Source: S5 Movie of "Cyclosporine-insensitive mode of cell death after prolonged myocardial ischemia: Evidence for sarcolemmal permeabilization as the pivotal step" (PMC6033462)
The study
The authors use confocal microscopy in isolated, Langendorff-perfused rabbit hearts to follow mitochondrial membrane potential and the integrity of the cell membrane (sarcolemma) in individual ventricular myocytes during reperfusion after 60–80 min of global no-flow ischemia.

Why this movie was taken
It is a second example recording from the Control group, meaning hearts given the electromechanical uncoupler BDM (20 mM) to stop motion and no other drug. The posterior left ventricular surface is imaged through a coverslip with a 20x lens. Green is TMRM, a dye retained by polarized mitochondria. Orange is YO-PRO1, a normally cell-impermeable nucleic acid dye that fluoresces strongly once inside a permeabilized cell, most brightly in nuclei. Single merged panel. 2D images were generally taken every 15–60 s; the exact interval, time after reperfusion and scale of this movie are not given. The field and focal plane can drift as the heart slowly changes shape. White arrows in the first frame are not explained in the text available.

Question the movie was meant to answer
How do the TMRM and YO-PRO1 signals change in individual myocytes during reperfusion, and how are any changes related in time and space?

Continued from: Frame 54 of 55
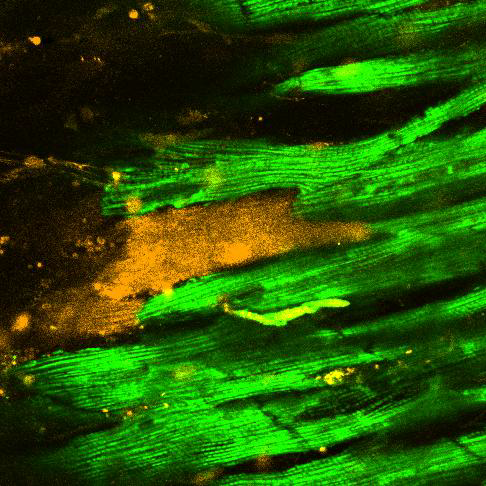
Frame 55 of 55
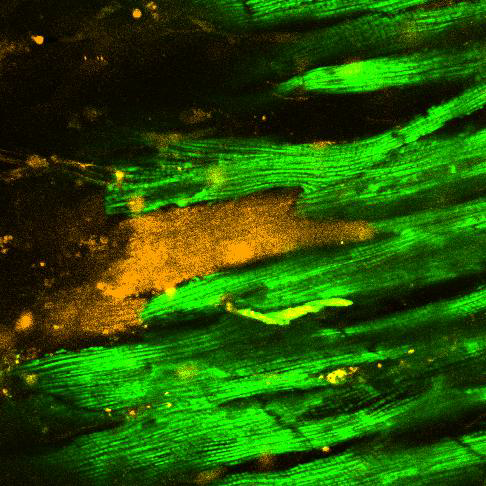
The dead myocyte and its energized neighbors don't visibly change over this last interval. The tissue slides slightly as a unit, the stepped border and the dead cell's length hold, no TMRM rows return, and its nucleus stays strongly YO-PRO1-positive. Cytoplasmic YO-PRO1 doesn't rise further. The winding cell still holds TMRM, and the TMRM-poor oval beside it stays dim.

Across the movie, this myocyte lost potential as a wave that ran from one end and stopped at a probable intercalated disc, and it shortened by about 15% as the wave swept through. YO-PRO1 became visible two to three frames after TMRM began to fall at the far end, yet spread through the stretch near the disc while its mitochondria were still polarized. It then built up slowly and stained the nucleus. The two failures are tightly linked in one cell, but the order doesn't establish cause: a breach too small to see could have started the wave, or failing mitochondria could have brought on the breach. The coupled partner's survival suggests that its disc membrane, and perhaps gap junctions closed by calcium (PMC8122935), contained the damage.

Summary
Myocyte respiration normally maintains the mitochondrial potential that retains TMRM and drives ATP synthesis; ATP powers the pumps that keep ions balanced across an intact sarcolemma. The interval is unstated, and the opening frames repeat one held image. At the typical 15–60 s, the remaining 49 steps span roughly 12–49 min.

Through frame 15, the myocytes in view were polarized and sealed, apart from a TMRM-free, YO-PRO1-positive stretch that entered the field from frame 10 and is probably an earlier-dead cell. Small YO-PRO1-bright nuclei probably belonged to injured non-myocytes. From frame 16, one upper myocyte, probably the one the arrows in frame 1 mark, lost TMRM from one end; the loss reached a stepped border by frame 22. The cell shortened by about 15% in frames 19–21. YO-PRO1 appeared throughout it from frames 19–20, kept rising, and clearly marked its nucleus by frame 38. It never regained TMRM, while adjacent polarized myocytes stayed energized. Calcium- and oxidant-driven permeability transition could explain the wave, but neither was measured. Most other dimming was reversible change in depth.

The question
The movie answers this partly: clearly for the spatial link, less so for order and cause. In one myocyte, TMRM loss and YO-PRO1 entry occupied the same territory and shared a border. TMRM loss was a wave lasting about six frames (16–22): a slow fade over the far half, then a sharp front. YO-PRO1 did not simply trail that front. It first became visible along nearly the whole cell within about a frame (19–20), two to three frames after depolarization began at the far end, but before mitochondria near the border lost potential (frames 21–22). It then accumulated for tens of frames, levelling off near frame 52.

Visible depolarization therefore began before visible leak in this cell, and leak was under way before depolarization was complete. A small breach could still have come first, because YO-PRO1 needs time to enter and bind. In the paper's cyclosporin A movie, a myocyte nucleus also gains YO-PRO1 while TMRM is still bright. One clear event, an unstated interval, a far end at the field edge and changing depth limit the conclusion.

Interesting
1. The wave stopped at a stepped border, and the partner beyond stayed energized for over 30 frames. The border repeats the outline of a dark stepped line visible before the wave, so it is probably an intercalated disc. Gap junctions closed by calcium may isolate dying cells, although in other work they also pass injury between myocytes during reperfusion (PMC8122935). I am confident of the arrest, less so of its cause. Test with N-cadherin and connexin-43 staining, calcium imaging and gap-junction modulators.

2. The myocyte shortened despite BDM. Nuclei near its two ends were drawn together by about 15% between frames 19 and 21, dragging nearby tissue, and only partly recoiled. This may be calcium-driven contracture limited by BDM, or rigor as ATP ran out. I am fairly confident of the shortening, not of its cause. Test with calcium imaging, blebbistatin in place of BDM, and sarcomere imaging.

3. A winding, probably capillary cell or pericyte carried both TMRM and YO-PRO1 (frames 38–55). It may admit dye through channels such as pannexin-1 or P2X7 while remaining polarized. My confidence is low because overlap and depth could explain it. Test with z-stacks, cell-type markers, channel blockers and a larger impermeant dye.

